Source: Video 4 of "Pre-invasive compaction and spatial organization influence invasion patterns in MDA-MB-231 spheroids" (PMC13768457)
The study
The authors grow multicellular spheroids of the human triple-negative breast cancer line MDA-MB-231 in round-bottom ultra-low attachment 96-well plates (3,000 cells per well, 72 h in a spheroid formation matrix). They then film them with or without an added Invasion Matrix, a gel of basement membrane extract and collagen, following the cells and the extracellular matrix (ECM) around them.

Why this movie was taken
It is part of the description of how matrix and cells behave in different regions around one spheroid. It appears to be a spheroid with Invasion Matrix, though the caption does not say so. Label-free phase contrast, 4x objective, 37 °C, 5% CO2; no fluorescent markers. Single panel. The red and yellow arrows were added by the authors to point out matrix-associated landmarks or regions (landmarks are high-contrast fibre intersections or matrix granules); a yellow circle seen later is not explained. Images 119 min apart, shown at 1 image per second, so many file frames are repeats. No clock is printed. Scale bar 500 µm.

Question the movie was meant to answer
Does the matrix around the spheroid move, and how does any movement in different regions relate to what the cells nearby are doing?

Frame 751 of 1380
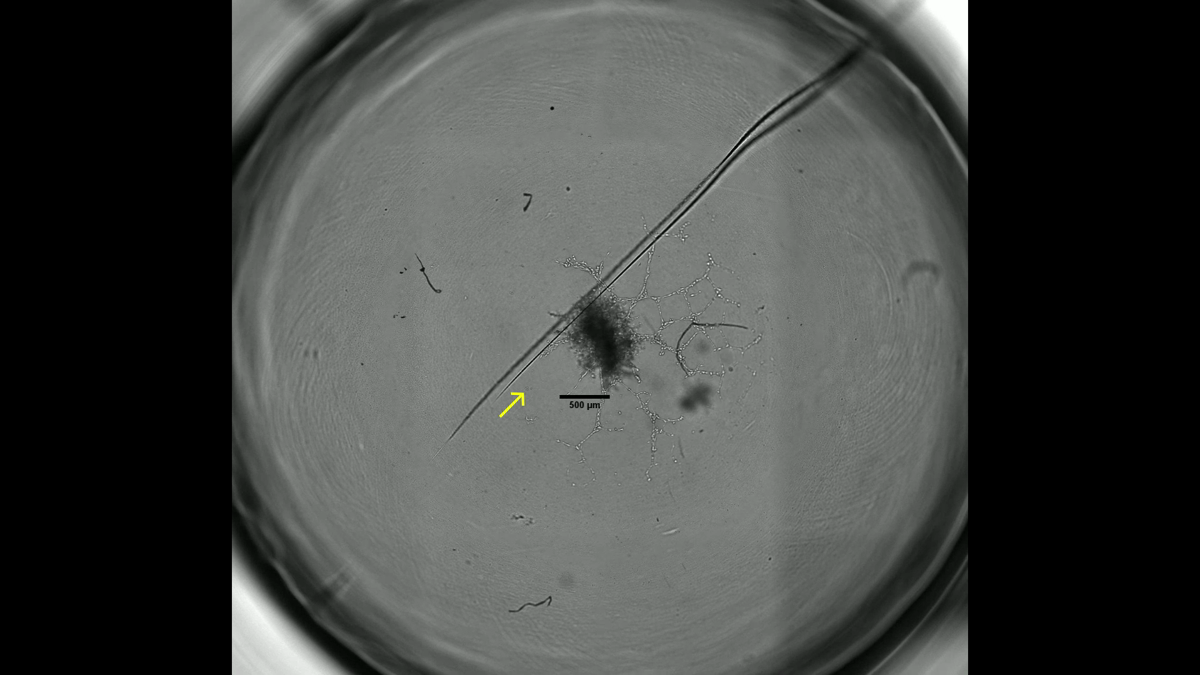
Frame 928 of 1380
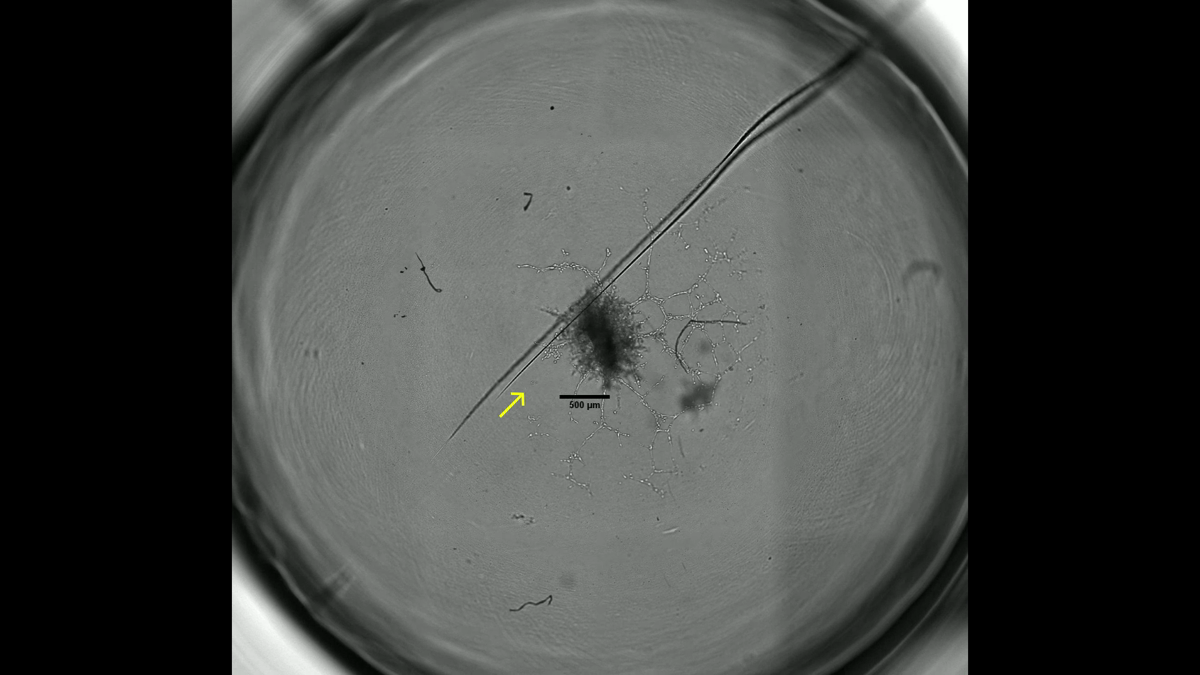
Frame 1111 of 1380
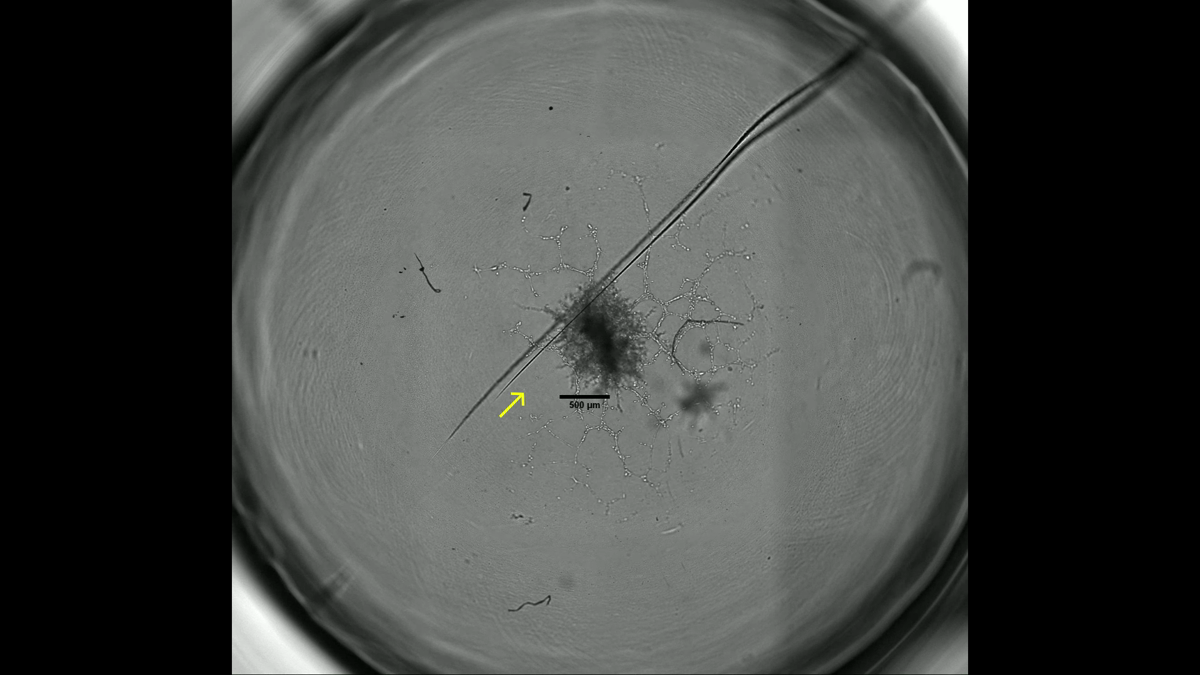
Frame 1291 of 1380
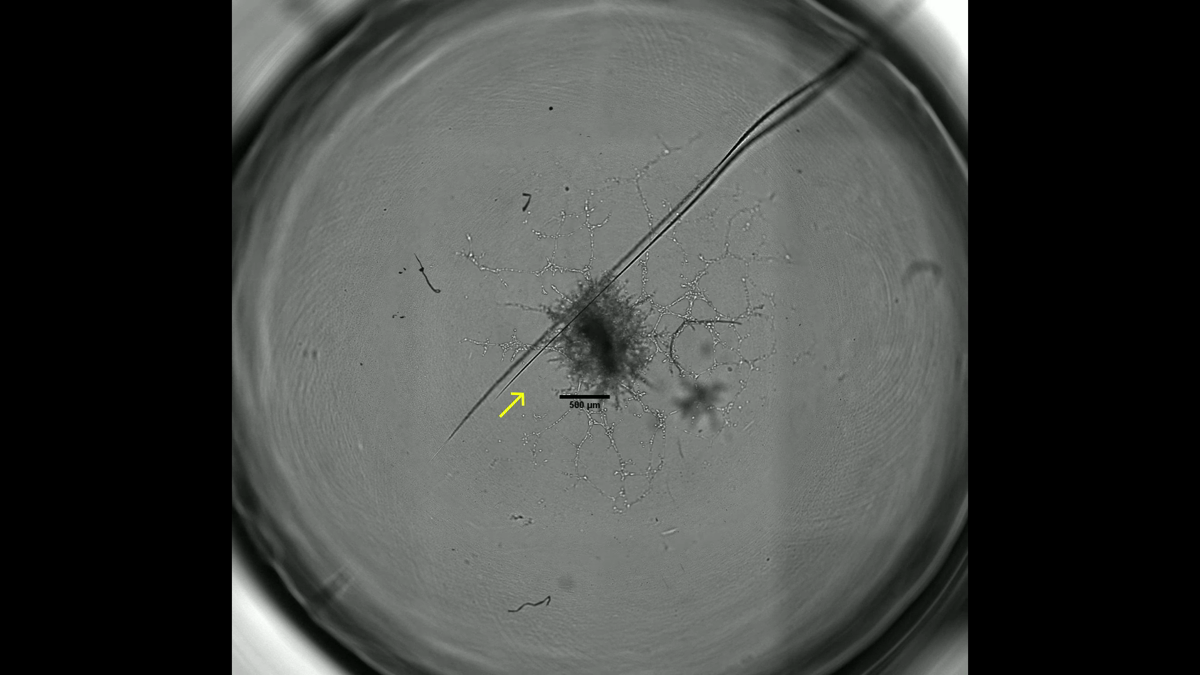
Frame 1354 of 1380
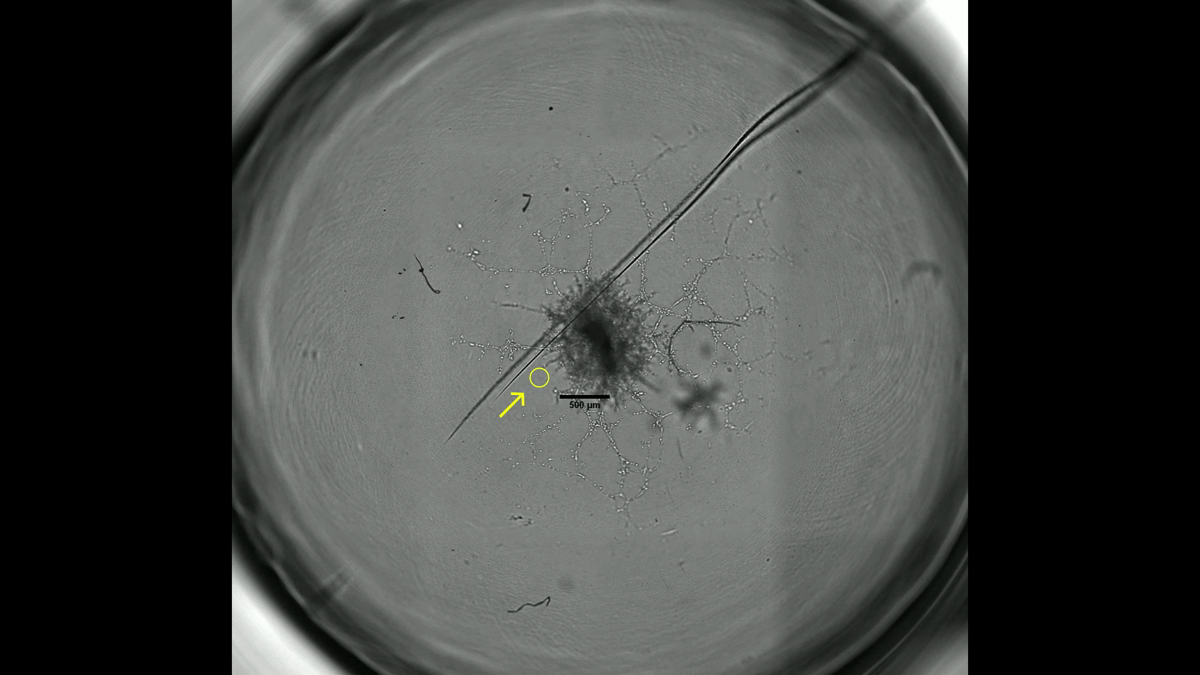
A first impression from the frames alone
Isolated, blurred, cell-like bodies appear far ahead of the visible network and change shape and place. Seen: from about 56 h a faint out-of-focus body appears a few hundred µm beyond the nearest resolved strand tips. It changes orientation and position from image to image, and by about 80 h several elongated or branched bodies lie there. No strand is seen connecting the first one to the network. Inference: these may be single cells migrating at another depth, possibly shed from the second, out-of-focus cluster, so the in-focus front would underestimate invasion range. Some steps look large for dense gel, which raises the possibility of movement along a gel–liquid surface or in a looser layer.

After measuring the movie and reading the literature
A tumour cell runs ahead of the network
In one well, a blurred cell-like body (one cell or a close pair) is seen from about 54 hours some 0.3 to 0.7 mm ahead of the visible tumour-cell network, where it moves, changes shape and becomes two bodies; it probably, though not certainly, broke off a nearby strand.

Neither depth nor nuclei could be tested here: the movie shows one plane without a label.

The observation itself is right. In all 19 images from 28 to 46 a cell-like body lies east of the network. It lengthens, rounds up, reverses and becomes two bodies, while specks around it stay still. It is first 269 µm and at most 671 µm ahead of the nearest resolved network cell; an earlier value of 678 µm came from a mask that missed the advancing strand tip and is withdrawn. Its mean speed is 38 µm/h over the seven well-seen steps, 44 if faint steps are included. A larger export of the same well shows the same thing, so compression did not create it, but this is one well and one event.

Its source is probably closer than the first reader thought. A strand tip at (776,361) in image 25 seems to leave, and two faint marks lead to the body in image 28. One of the marks is no stronger than noise, so this is likely, not shown. No track leads from the blurred cluster. The later bodies include two that continue from the first, by division or by separation of a pair, and others arriving with the network.

Why it is dark and blurred is inferred. A round well bottom would lift cells as they crawl outward. One z-series, Video 6, shows the brightest plane rising with radius, and some outer strands sharpening at higher planes. But the rise is weak and levels off, the darkest plane does not follow the simple rule, and upper strands in that well do not fit. The bright-to-dark change in the main movie is not steady with radius either, and a tile seam lies nearby. I give height 65% and the curved bottom 55%.

The speed does not require a liquid surface: other tumour cells move at about 30 µm/h in Matrigel close to a rigid support, though one range for MDA-MB-231 in collagen is slower. Migration along the plate, which the authors cannot exclude, remains possible.

In Video S2, one of three sectors viewed has a tip that briefly stands apart; it is bright, closer and unmeasured. The paper's text does not mention such cells; its figures could not be viewed. Release of single breast cancer cells from strands is known. What remains is a caution: in this well, a front drawn round the connected network would miss cells up to 0.67 mm farther out. Z-stacks, a nuclear label and 10-minute intervals would settle origin, division and depth.

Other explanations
(1) Shed from the second, out-of-focus cluster: about 12%. For: it is also out of focus. Against: about 1 mm away, no track from it found, and a strand-tip track fits. (2) Cell already in another layer, unrelated to the traced tip: about 18%. For: the trace drops to noise at image 26. Against: positions and direction are continuous. (3) Debris, drift or compression: about 5%. Against: shape change, reversal, still neighbours, same in S1. (4) Blur from tile seam or wall optics rather than height: about 35%. For: the seam at x~778 and the wall ripples. Against: in image 32 dark network cells also occur at about (745,190), left of the seam. (5) Sliding at the gel-medium surface: about 5–10%; not tested, since depth is unknown. (6) Two bodies by division (45%) or by separation of a pair (55%): compact body at image 35 favours division; two lobes in images 30–32 favour a pair. (7) A thin unresolved process still joining body and strand: about 15%; cannot be excluded at 4x.

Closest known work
Nearest: PMC6176993 (opened), 4T1 and MMT breast cancer spheroids in mice, with 3D culture: spindle-shaped single cells detach and lie closer to strands than to the main mass. Same: release of single cells from strands. Differs: other cell lines, in vivo. What is left as new is small: one such event in MDA-MB-231 in a round-bottom assay, with the network later coming close. PMC3338483 (opened): glioblastoma cells in Matrigel, 29.5 µm/h near the rigid support against 7.6 high in the gel; same interface idea, other cell type, flat glass. PMC13345270 (opened): elongated MDA-MB-231 in collagen, 0.2–0.3 µm/min (12–18 µm/h) at 300–500 ng/mL CXCL12; slower, but other matrix and gradient, and no value without CXCL12 was extracted. PMC13568528 (abstract only): model of clusters, fingers and singles.

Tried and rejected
Debris, compression and repeated-frame artefacts. Origin in the blurred cluster: no track found. Dark contrast as a count of cells: about 400 in image 30, 331 in 35, 393 in 36 and 977 in 40; it varies with focus, does not double cleanly at the one-to-two step, and was not used. Registration on the lower-right wall gave jumps of up to 39 px along one axis only; taken as failure on texture or a changing bright edge because static specks do not jump. My first gap of 678 µm was withdrawn (mask error, see details). My first submission overstated the Video 6 trend and the S2 repeat; both are narrowed. Search for MDA-MB-231 speeds on flat surfaces: nothing usable.

